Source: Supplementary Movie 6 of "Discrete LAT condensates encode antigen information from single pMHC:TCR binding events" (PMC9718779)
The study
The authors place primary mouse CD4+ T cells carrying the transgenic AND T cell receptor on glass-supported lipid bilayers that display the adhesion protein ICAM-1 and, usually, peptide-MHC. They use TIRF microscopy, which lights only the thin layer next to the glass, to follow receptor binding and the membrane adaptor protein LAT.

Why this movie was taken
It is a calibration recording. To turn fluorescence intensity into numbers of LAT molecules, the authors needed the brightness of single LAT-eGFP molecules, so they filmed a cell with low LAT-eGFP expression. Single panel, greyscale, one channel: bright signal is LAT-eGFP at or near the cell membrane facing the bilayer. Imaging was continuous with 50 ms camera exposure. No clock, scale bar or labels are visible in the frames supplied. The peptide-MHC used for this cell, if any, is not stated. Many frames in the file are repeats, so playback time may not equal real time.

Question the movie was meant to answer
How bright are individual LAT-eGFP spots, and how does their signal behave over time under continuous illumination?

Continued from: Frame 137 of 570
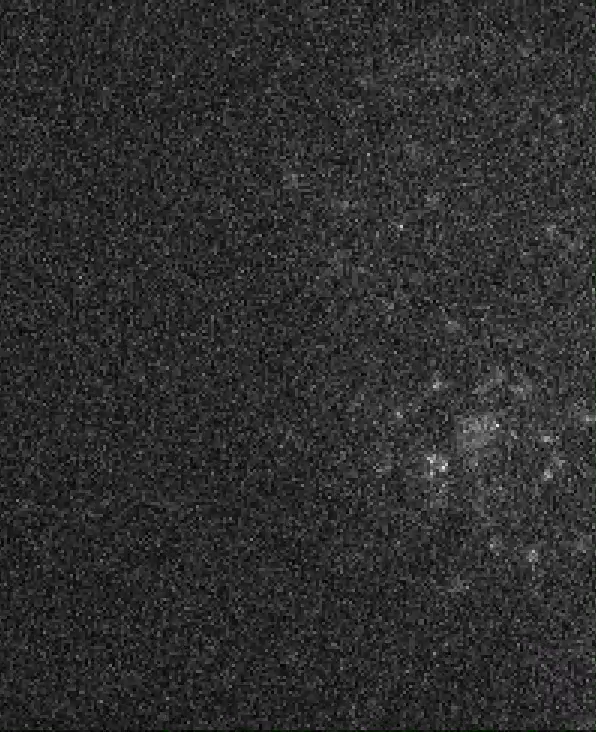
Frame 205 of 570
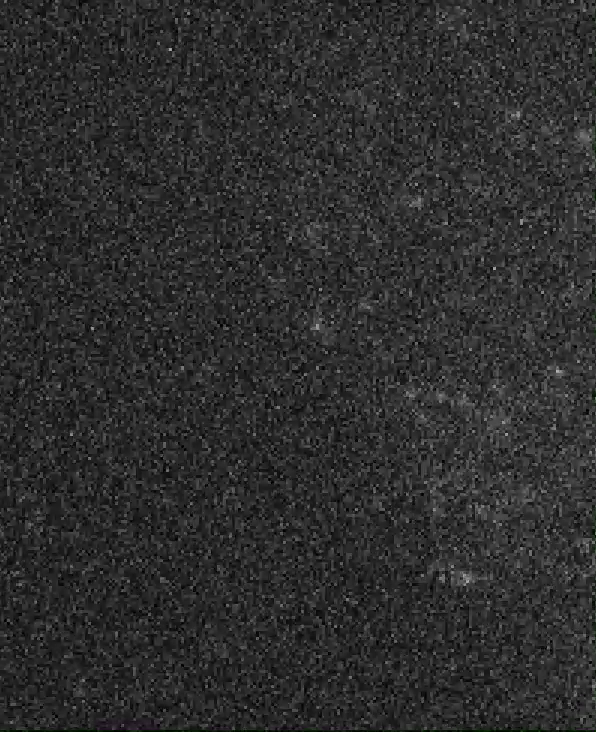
The slow LAT-eGFP sites in the lower contact lose their signal over this interval, each at its own time. The focus toward the outer margin goes first: LAT there gives way to scattered puncta and streaks slightly deeper and lower, which later thin out. That fits a loose group dispersing better than a stable cluster. The anchored deep punctum keeps its level for a few images, drops to about half, then fades into background. Bleaching or departure could each do this, but the intermediate level spoils it as a clean single step.

The broad patch outlasts them and drifts slowly deeper, standing at more than twice the surrounding signal until late, then becomes almost indistinct. LAT spreading out, bleaching, or that membrane or compartment leaving the TIRF layer could each explain its loss; no spreading ring supports fusion. In the middle-to-upper contact, LAT returns to the repeatedly used site, holds it with uneven brightness and also shifts slightly deeper. Both may be riding on moving membrane or cortex.

Detectable puncta fall by nearly half and the haze weakens too, mostly through cumulative bleaching. Puncta still exchange in the upper contact, so the cell remains attached.

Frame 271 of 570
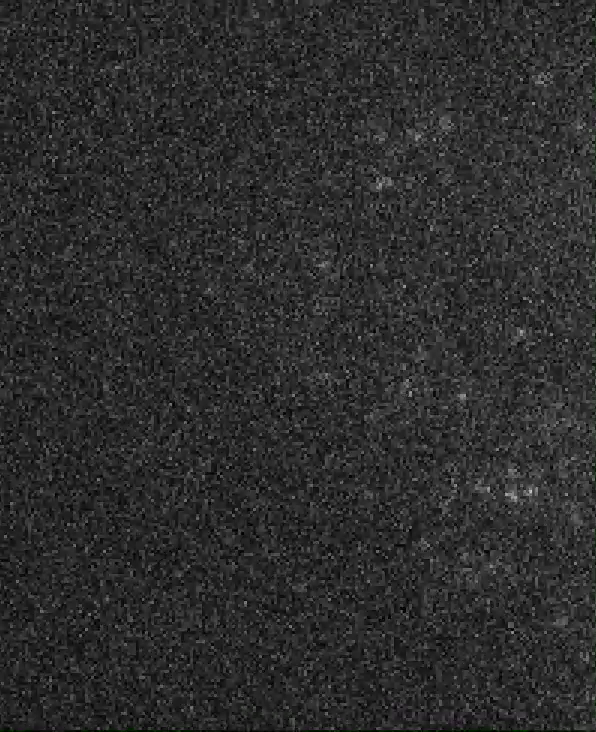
Fluorescent LAT-eGFP gathers again deep in the contact. As scattered puncta come and go in the lower contact, a broad LAT patch forms deeper than the one that had faded, stands at about twice the surrounding signal, then weakens. It may be the same compartment or close membrane area carried inward, or a new one; the faint images between them prevent a link.

The number of LAT puncta in the lower contact swings widely from image to image with no steady rise, so their brief abundance is mostly chance exchange of a small population. The haze continues to fall slowly, as bleaching predicts.

Two slow sites persist. In the lower-middle contact, one LAT punctum reappears within a short step of the same place, and in the middle-to-upper contact the repeatedly used site is occupied again in most images. Its brightness rises and falls, so this is no single bleaching step; confinement, blinking or replacement all fit.

The cell also begins to push its middle outer margin outward. At the end a short row of bright points appears deeper in the contact. Several LAT molecules probably lie close together there, but one image cannot show that they are bound.

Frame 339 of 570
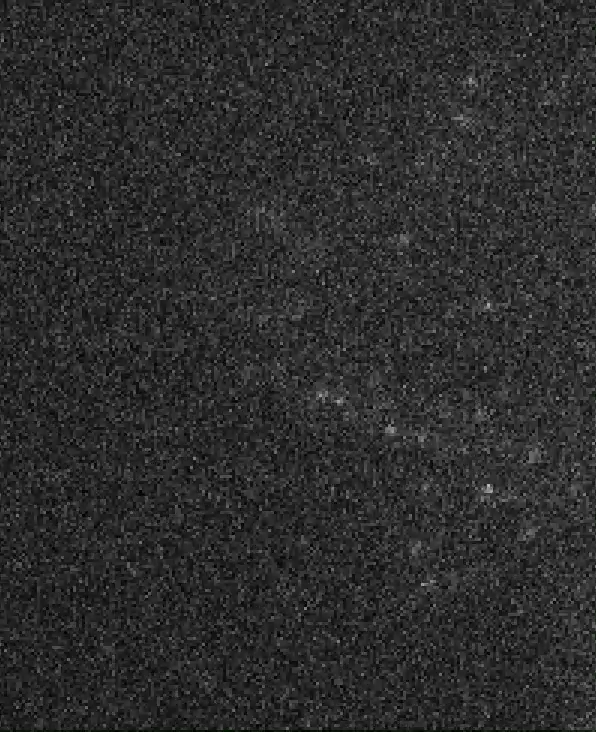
LAT-eGFP keeps exchanging sites while the cell extends its middle outer margin by roughly a tenth of the visible contact height. Haze and puncta now occupy membrane where there was little signal before. The short deep row breaks up by the next image, so a stable, bound cluster there is unlikely.

Few LAT puncta lie outside the deepest contact for an image or two, then several return. With so few molecules, chance alone can produce such a gap, so it does not demonstrate a wave of arrival. The haze declines slowly, as expected if bleaching still removes LAT slightly faster than it is replaced.

In the middle-to-upper contact, the repeatedly used site holds LAT over several images, then falls to background in one image step and stays dark. Bleaching of one eGFP fits, although detachment, a long dark state or axial escape would look alike.

Later puncta form short diagonal rows just inside the lower outer margin, including a loose row in the latest image. Averaged over these images, LAT signal is about a fifth stronger there than further in. LAT may slow or accumulate at this border, or the membrane may sit closer to the glass; single rows could still be chance.

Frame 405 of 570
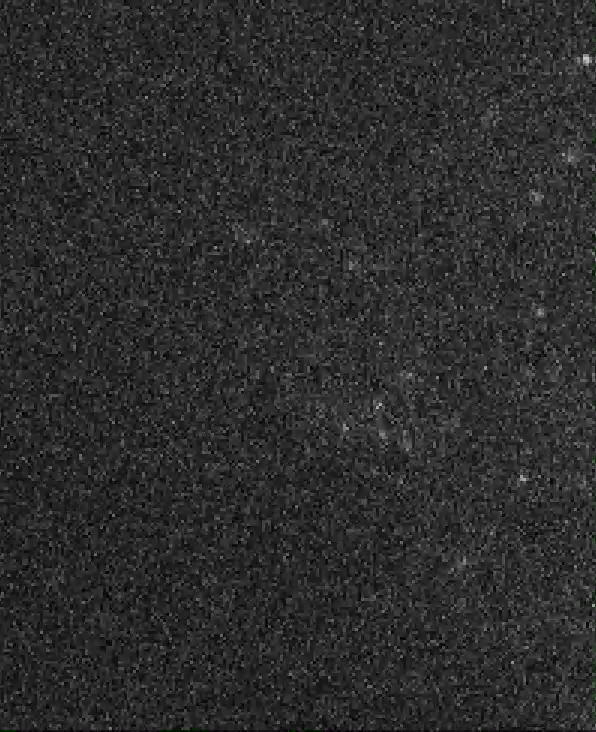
LAT-eGFP keeps returning to the outer part of mid-contact while most of the population reshuffles around it. The single diagonal row is gone by the next image, but LAT keeps populating the same border. A broad patch brightens into a tight group of points, appears slightly lower and looser, fades to haze with puncta beside it, and ends as separate spots. On average LAT is slightly denser just inside this lower outer margin than further in. LAT may linger at the border, or membrane may lie closer to the bilayer there. The changing arrangement argues against a rigid cluster.

Deep in the contact, one LAT punctum holds its site for most of the interval, vanishing twice and returning. Another, lower down, is bright, nearly lost, then visible a short step away. Blinking, motion blur, axial movement or replacement could explain these recoveries; permanent bleaching of one eGFP cannot.

Neither haze nor the number of puncta declines further despite continued illumination. Unbleached LAT is probably moving in from elsewhere on the cell about as fast as molecules bleach. A bright LAT punctum appears abruptly at the far upper edge of the deep contact in the latest image.

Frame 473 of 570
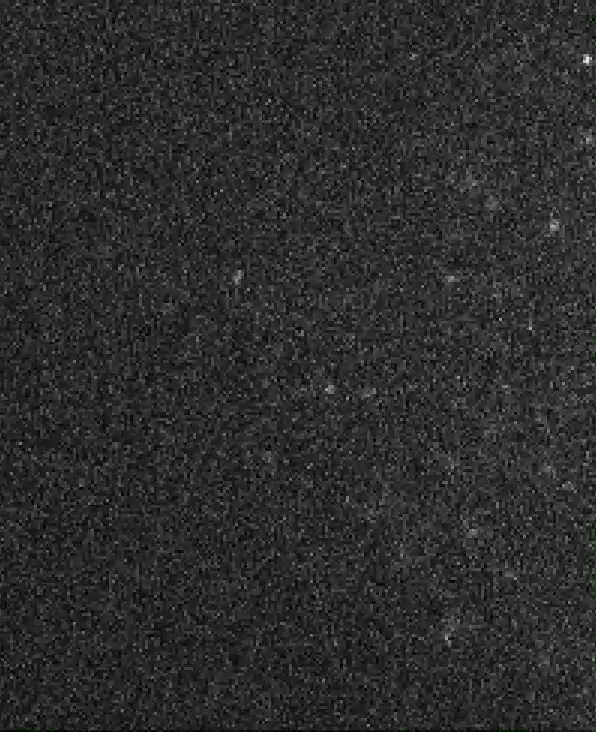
LAT-eGFP now shows its steadiest behaviour so far: the punctum at the far upper edge of the deep contact holds one site in every image at nearly constant brightness, while most other LAT reshuffles. Free diffusion would not do this, so the LAT is probably tethered, on a docked vesicle or stuck to the glass. With no loss step yet, its molecule number stays unknown.

Just below it, another LAT punctum lingers near one site through the later images, dimming and then recovering, which permanent bleaching of a single eGFP cannot explain. The site-holding deep LAT from my last note dims, brightens and then vanishes within one image step. Single-eGFP bleaching fits that loss, but so does escape. The lower one weakens with a slight shift before disappearing, which favours movement.

The mid-contact group loosens into separate, shifting puncta and its site ends nearly empty, further evidence against a stable cluster. The cell meanwhile spreads its lower edge outward, and LAT puncta appear on this newly covered area. The haze holds its level, so mobile, fluorescent LAT is still being replenished or remains in reserve.

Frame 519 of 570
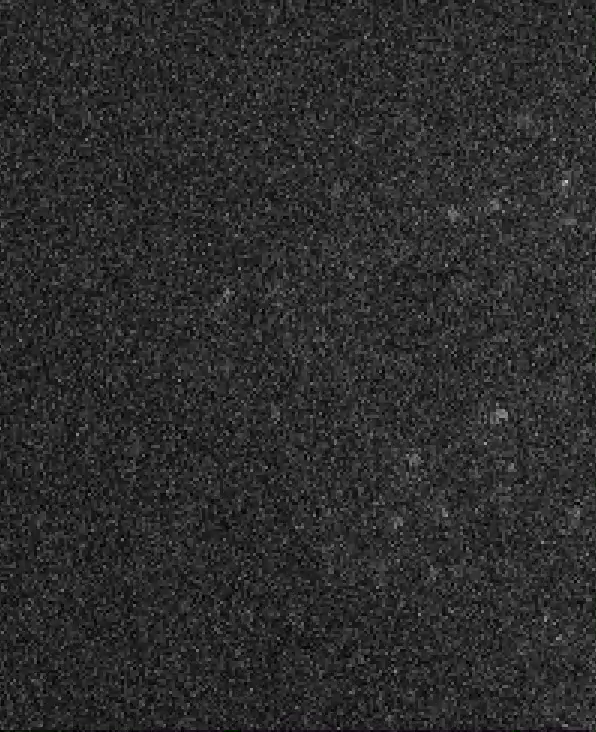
The anchored LAT-eGFP at the far upper edge of the deep contact finally goes dark. It keeps a level brightness with no dimming trend through the early images, then drops to background within one image step, with no lasting dim remnant, and does not return. This is the strongest candidate yet for one eGFP bleaching in a single step, though detachment, a vesicle leaving the TIRF layer or a long dark state would look alike. It was nearly twice as bright as most other site-holding puncta, so it was either one well-focused, immobile eGFP or two lost together.

Just below, the lingering LAT punctum holds its site, then appears a short step deeper and weakens. If it is the same LAT, it is confined rather than fixed.

In the lower contact near its outer margin, scattered LAT gathers into a broad, bright patch, then loosens within one step into small, shifting puncta. Several LAT molecules probably converge briefly there, on close membrane or vesicles, without a stable cluster. Puncta still reappear throughout the contact, so a mobile fluorescent pool survives.

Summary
LAT is a membrane adaptor that, in other work, is phosphorylated after receptor triggering and can gather signalling partners; single LAT molecules then build immobile assemblies that need this phosphorylation (PMC12071625). In this T cell LAT-eGFP is sparse, appearing as separate puncta over a faint haze. Most LAT changes sites between images, as expected for lateral diffusion with brief pauses. A minority stays put: a multi-molecule focus at mid-contact (frames 28–54), a deep punctum (about 85–147), a repeatedly used site in the middle-to-upper contact (about 64–307) and a far-upper punctum (405–487).

The cell also changes its contact. Its lower outer margin withdraws by about a third of the visible contact height up to about frame 140 while the upper margin extends; later the middle outer margin and lower edge extend. Puncta fall from about 70 per image to about 20 by frame 170, then nearly level off near 17, while the haze falls until about frame 300. Signalling was not shown. The file holds only 99 different images and is frozen after frame 518. The margin moves too far per image for images only 50 ms apart, so they were probably sampled more sparsely; times are frame numbers.

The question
Partly. Individual LAT-eGFP spots are resolved, and their brightness can be compared but not converted to molecules. Several site-holding puncta sit near one level. The deep one doubles for one image and returns, as a second molecule would, while the far-upper one is nearly twice as bright. Depth in the TIRF field and motion also change brightness. Under continuous illumination the signal declines strongly and then levels off. The best single-step candidate is the far-upper punctum: steady for 17 images, then gone in one (between frames 487 and 492). The middle-to-upper site also falls to background in one image after frame 307, but it had gone dark and lit up before. The mid-contact focus fades in stages and is a poor standard. Detachment, dark states and axial escape remain possible. Calibration needs every exposure and background-subtracted traces from many immobile spots.

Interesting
First, a broad LAT patch in the lower-middle contact (about frames 75–200) drifts deeper and stands out more as the haze falls; a similar patch lies deeper at about 240–266. I am confident of the patch and its drift, less sure that the two are one. It could be closely apposed membrane, vesicles beneath it, or LAT held by moving cortex. A membrane dye or interference imaging, with a vesicle marker, would separate these.

Second, one middle-to-upper site is lit in about two-thirds of images from frames 64 to 328, against about 8% for random sites, with dark gaps. I am confident it recurs. One blinking, tethered LAT, a trap that catches successive molecules, or a docked vesicle could explain it. Single-particle tracking with tyrosine-mutant LAT and blinking measured in fixed cells would tell them apart.

Third, puncta persist at a nearly steady number from about frame 200 despite illumination. Short sparse spells are within chance variation, but the plateau suggests that unbleached LAT enters from elsewhere on the cell or from vesicles. I am fairly sure of the plateau, less of its source. Bleaching the contact and timing recovery, compared with fixed cells, would test it.

